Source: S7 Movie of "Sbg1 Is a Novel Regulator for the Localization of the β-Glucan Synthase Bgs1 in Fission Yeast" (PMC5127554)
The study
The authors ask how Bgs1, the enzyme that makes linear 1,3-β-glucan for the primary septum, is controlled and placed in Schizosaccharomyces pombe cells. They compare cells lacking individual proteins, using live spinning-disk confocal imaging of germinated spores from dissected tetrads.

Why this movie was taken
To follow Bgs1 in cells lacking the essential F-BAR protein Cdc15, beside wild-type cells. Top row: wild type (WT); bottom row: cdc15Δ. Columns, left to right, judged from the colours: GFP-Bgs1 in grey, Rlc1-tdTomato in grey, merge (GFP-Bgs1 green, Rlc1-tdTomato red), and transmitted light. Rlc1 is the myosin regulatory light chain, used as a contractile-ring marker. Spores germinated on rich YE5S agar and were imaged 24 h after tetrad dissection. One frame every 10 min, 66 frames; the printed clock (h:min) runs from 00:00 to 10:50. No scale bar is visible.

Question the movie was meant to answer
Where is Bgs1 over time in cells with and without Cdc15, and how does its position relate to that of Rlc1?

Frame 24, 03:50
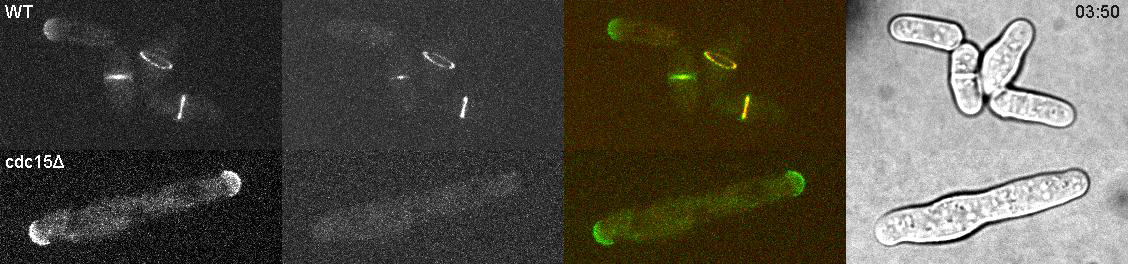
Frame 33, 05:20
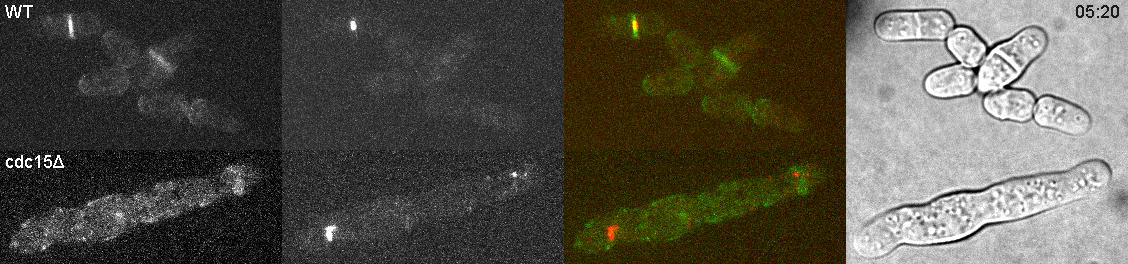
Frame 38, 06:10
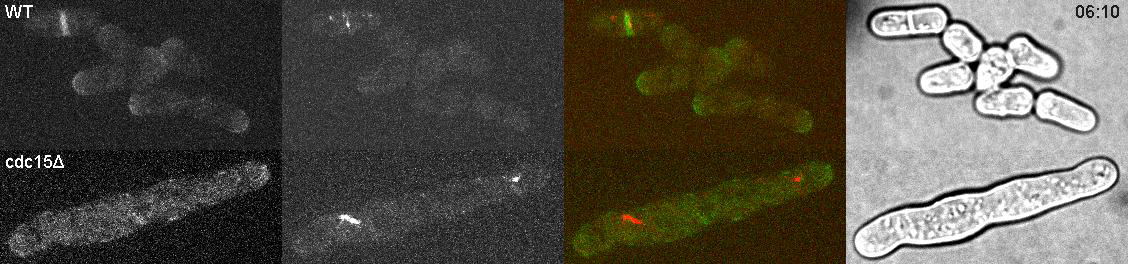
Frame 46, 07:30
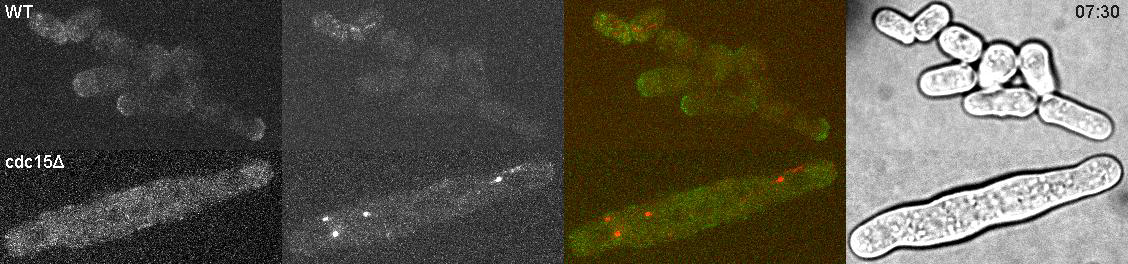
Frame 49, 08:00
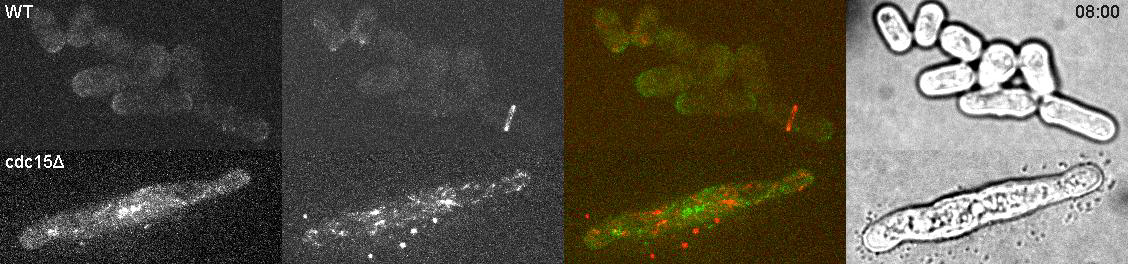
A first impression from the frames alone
Bgs1 leaves the tips on schedule and joins collapsed myosin without a ring, then is lost while the myosin stays. Seen: Rlc1 forms a near-transverse band and a network at 04:30 while Bgs1 still caps both tips. By 04:50 the caps are gone and Bgs1 marks the collapsed Rlc1 spots, more strongly at the dimmer one. By 06:10 Rlc1 clusters are still bright but Bgs1 is no longer clearly enriched. The roughly 20 min lag resembles the wild-type lag. Inference: the cell-cycle cue for leaving the tips and some delivery may work without Cdc15, while retention at the cortex fails. The Bgs1 could also be vesicles or endosomes trapped in an actin-myosin clump rather than membrane-inserted enzyme.

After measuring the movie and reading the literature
Wall enzyme briefly joins collapsed myosin clumps
In one fission yeast cell lacking Cdc15, the wall-building enzyme Bgs1 left the cell tips and sat briefly on two collapsed myosin clumps before fading while the myosin stayed, as the source paper already reports for a third of such cells and shows in its Figure 6B.

Bgs1 makes the linear glucan of the primary septum. In wild-type fission yeast it leaves the growing tips at division and joins the contractile ring. The reader proposed that without Cdc15 it still leaves the tips on time, joins collapsed myosin, and is lost while the myosin stays.

The movie has one cdc15Δ cell, and two limits come first. The tests of mechanism (a vesicle marker, a membrane dye, FRAP, faster imaging) cannot be run here. And in this cell's earlier myosin episode, 0 of 16 clump measurements showed Bgs1, although that episode began before frame 1 and an early enrichment may have been missed.

In the second episode the observation holds. At frames 28 and 29 a myosin band and network are present while Bgs1 caps both tips at about twice the mid-cell level. At frame 30 the caps are gone, the myosin has collapsed, and 2 of 2 clumps carry Bgs1: +126±13 grey levels on the smaller, +61±7 on the larger, values that few positions in the cell reach (p=0.002 and 0.015). Enrichment fades, unevenly at the right-hand cluster, and is essentially gone by frames 37-38 with myosin still bright. Bleed-through is unlikely, because equally bright myosin at other times gives little green and cells without GFP are dark at 488 nm.

The timing resembles wild type. Bgs1 follows first myosin by 20 min here and by about 10-30 min in 4 of 4 wild-type cells; caps are gone about 20 min after first myosin here and in the 2 wild-type cells that could be measured. With frames 10 min apart this is weak evidence, and the mutant caps drop more abruptly.

Tip exit, joining and fading are seen. That retention fails, or that the spots are inserted enzyme, is untested. Strong signal coincides with compaction, which suits trapped vesicles, but compaction alone is not enough, and it is not generally needed, since Bgs1 joins uncollapsed rings in wild type and weakly in sbg1Δ.

The source paper already reports the finding. Of 27 cdc15Δ cells, 33% had Bgs1 with Rlc1 briefly after collapse and 52% had none at the division site. Figure 6B prints what is, by shape and timing, this same cell, frames 27-33. What remains is the comparison of timing and the unequal enrichment, from one cell, so the result scores low.

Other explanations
1. Vesicles, endosomes or gathered membrane caught in the clump. For: strong GFP appears with compaction; the GFP peak is about 2-5 px from the clump centre. Against: GFP disperses while the clump stays compact, and the first-episode clumps had none. Untested; about 45%.
2. Red-to-green bleed-through. Against: bright red at frames 1-14, 28-29 and 37-48 gives little green, and the smaller clump has more; cells without GFP are dark at 488 nm over bright Rlc1-tdTomato (S6C). S5 reports none. These controls are not cdc15Δ cells. About 3%.
3. Chance overlap of cortical GFP patches in projection. Against: z=6.3 and 3.4 in one frame, and enrichment at 31 and 32. For: cortical patches are common from frame 30. About 8%.
4. Bleaching as the cause of fading. Against: mid-cell GFP is 72 at both frame 30 and frame 38. About 2%.

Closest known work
PMC5127554 (source, opened): nearest; same cell, same observation, with counts. Left over: the lag and cap-loss comparison with WT, and the per-clump difference, from one cell.
PMC4489101 (opened at passages): Cdc15, Pxl1 and Bgs1 anchor the ring; states that Cdc15 helps deliver Bgs1 from the Golgi. No post-collapse Bgs1 spots in the passages read.
PMC5066963 (opened at passages): Sbg1 links ring and synthases; cites Cdc15 transport of Bgs1. About sbg1.
PMC3419747 (not opened, abstract only): ring collapse under stress in bgs1 and cfh3 mutants.
Reference 1 of the source, on slowed Bgs1 transport in cdc15 mutants, was not found by search.

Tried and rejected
Compaction as the general trigger: rejected after a check. The earlier contrast with sbg1Δ (GFP held on the aster for over 3 h) is kept only as a description, since weak GFP was already on its Rlc1 structures before collapse (about 10-30 grey levels), where slight bleed-through from very bright red is not excluded. Bleed-through and bleaching in cdc15Δ: rejected as main causes. Repeated frames: none in the cdc15Δ panels. First tip mask sometimes split the cell and was replaced. WT cap windows missed the cap in cells 3 and 4, so those two are not counted.

